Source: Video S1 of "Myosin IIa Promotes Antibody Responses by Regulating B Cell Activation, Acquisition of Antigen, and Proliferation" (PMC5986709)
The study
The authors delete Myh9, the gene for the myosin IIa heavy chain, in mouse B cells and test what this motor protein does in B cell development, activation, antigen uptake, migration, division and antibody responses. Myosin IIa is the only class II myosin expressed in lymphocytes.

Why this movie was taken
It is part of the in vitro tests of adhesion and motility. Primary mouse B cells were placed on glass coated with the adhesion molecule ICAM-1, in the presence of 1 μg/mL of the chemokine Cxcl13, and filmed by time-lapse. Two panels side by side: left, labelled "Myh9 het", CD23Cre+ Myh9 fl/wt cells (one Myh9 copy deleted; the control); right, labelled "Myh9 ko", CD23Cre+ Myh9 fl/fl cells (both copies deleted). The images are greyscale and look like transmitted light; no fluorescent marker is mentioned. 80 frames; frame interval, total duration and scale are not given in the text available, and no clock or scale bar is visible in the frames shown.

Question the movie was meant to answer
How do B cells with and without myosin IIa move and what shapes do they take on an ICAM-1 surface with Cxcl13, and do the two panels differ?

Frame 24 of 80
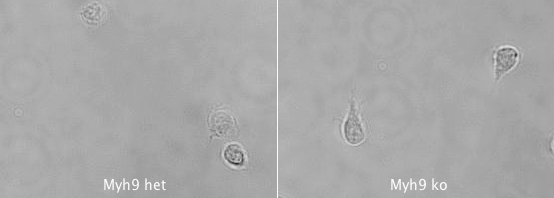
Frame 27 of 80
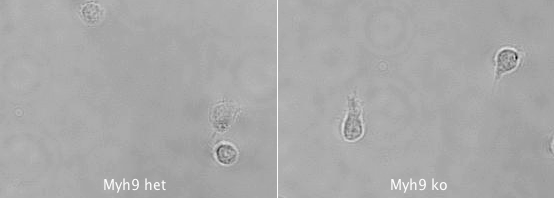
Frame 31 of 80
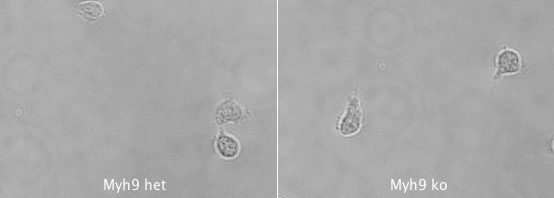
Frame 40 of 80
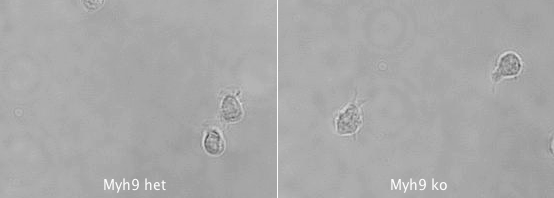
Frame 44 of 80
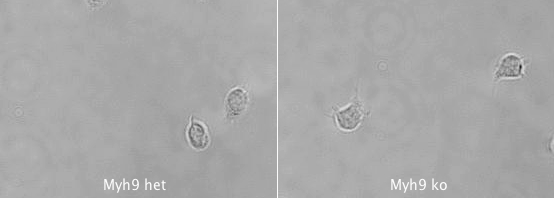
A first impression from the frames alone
Tail absorbed and redrawn along one persistent attachment. Seen: the thick column merges into the body around 31-40, a thin thread stays near the old tip, and a column reappears along the same line by 68-72. The body meanwhile swings or reshapes around almost the same place. A simple failure to retract would leave a permanently stretched tail. Here the bulk of the tail retracts, but the last contact does not let go. Inference: withdrawing tail cytoplasm and releasing the final adhesion may be separate steps, with only the second depending strongly on myosin IIa. The surviving thread might also act as a track that guides the next column.

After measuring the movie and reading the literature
Myosin-less B cells refill tails along one line
In both B cells lacking myosin IIa that could be read in one short movie, the thick part of the tail shrank into the body and refilled along the same narrow line, where a thin thread held its place for at least 30 to 40 frames but was not visible throughout.

What could not be tested comes first. The movie is brightfield, so no adhesion, LFA-1 or actin is visible; there is one video, two readable knockout cells and one readable control tail. The claim that tail withdrawal and last-contact release are separate, myosin-dependent steps is therefore untested.

What is seen is narrower. In 2 of 2 readable knockout cells a thick tail shrinks and refills along the same line. In the first cell the column peaks near frames 30, 52 and 72-78, with troughs near 33 and 63, and the line holds x 355-358 from about frame 27. In the second cell the tail signal peaks near 37 and 49 with a trough near 43, while its thread is detected for 42 consecutive frames, 22-63, within about 1-2 pixels. Drift is negligible.

Several measurements go against the first reading. In the first cell no thread is detected before frame 27, in either segment (0 of 26 frames), and it then appears beyond the old visible tip, so it may be outgrowth or something previously out of view rather than a remnant. Its middle part vanishes for frames 58-67, when only the distal part bridges the trough. In the second cell the thread is undetected from 64. Body and tail areas do not trade off (r=+0.13), and tail area does not rise with stretching distance (r=-0.10), so neither simple cytoplasm exchange nor passive stretch is supported. Fitted tail axes give no single stable pivot.

The best account is still a rear held on ICAM-1 by weak release, in line with the paper's conclusion that myosin IIa is needed for detachment, at about 55%. Outgrowth is the main rival for the first cell. Ordinary B-cell behaviour is not excluded: the control tail is exposed only briefly, and a control fixed-point run of 30 frames is contaminated by the body. Guidance by the thread cannot be told from geometry.

The source reports elongated uropods and slower crawling; its graphical abstract and supplements add no tail dynamics. The nearest known result I opened is calpain-blocked T cells on ICAM-1, with thin attached rear extensions that finally rupture. Long uropods in Mst1-deficient T cells and respreading along retraction fibres are close relatives. What remains is a shrink-and-refill cycle along one line in two cells, for which two searches found no match. Imaging LFA-1 at the tip through a cycle, cutting the thread, and scoring tip lifetimes in many cells of both genotypes would decide.

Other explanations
1. Outgrowth, about 30% for KO1: rear filopodia or a rear-directed protrusion extend along a line and the tail fills behind them. FOR: 0 of 26 detections before frame 27, then middle before distal; column signal highest when the body is nearest the tail (r=-0.54 with body y). AGAINST: fixed lateral position; in KO2 the thread is seen from about 15-22 and stays put.

2. Visibility, about 15% as the main cause: one focal plane, so thread and tail may lift or thin out of view. FOR: dropouts at 58-67 (KO1) and 64-80 (KO2), and no opposing body-tail area change. AGAINST: the tail end itself moves, and the KO2 bulb visibly merges with the body. This could also explain the late KO1 appearance.

3. Ordinary B-cell behaviour unrelated to myosin IIa: not excluded. The one readable het tail is clearly exposed only about frames 61-67, its tip region perhaps held about 50-65. A fixed-point test at that het tip gave a 30-frame run, contaminated by the cell body, so no KO-het difference is claimed.

4. Guiding thread versus geometry: not separable. A body tied at a point draws its tail along that line.

5. Static mark or drift: excluded.

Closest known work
Nearest, PMC2994845 (passages opened): calpain-blocked T cells on ICAM-1 form thin LFA-1-bearing rear extensions, attached until they rupture. Same: thin rear attachment holding while the cell moves; adhesion release as its own step. Differs: calpain, T cells; repeated refilling not described in the passages read. Left as new: only the shrink-and-refill along one line, in 2 cells.

PMC4136924 (passages opened): a fraction of Mst1-deficient T cells on ICAM-1 form long uropods; myosin inhibition also disturbs LFA-1 placement. Differs: no cycling described.

PMC3808352 (passages opened): FLNa-null neutrophils fail to retract tails; it cites MLCK-inhibited neutrophils with a thin anchored, elongating uropod. Differs: no refilling in passages read.

PMC7614879 (passages opened): daughter cells respread along retraction fibres. Same: regrowth along surviving threads. Differs: dividing epithelial cells.

PMC4848558 (passages opened): Rho or ROCK loss gives long trailing ends in monocytes and macrophages. Differs: no refilling in passages read.

PMC5986709 (source, passages opened): elongated uropods only.

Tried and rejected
Drift, repeated frames and a static mark were rejected. Cytoplasm exchange and simple stretch were tested by area and distance and not supported. A single pivot was unstable between sub-periods. The pixel-persistence comparison of KO with het was dropped: bodies and cell contacts give long het runs too (43 frames; 30 frames). A regular rhythm was dropped: three peaks in one cell are too few. Two searches for refilling along an anchored leukocyte tail found no match, but cover only open titles and abstracts.

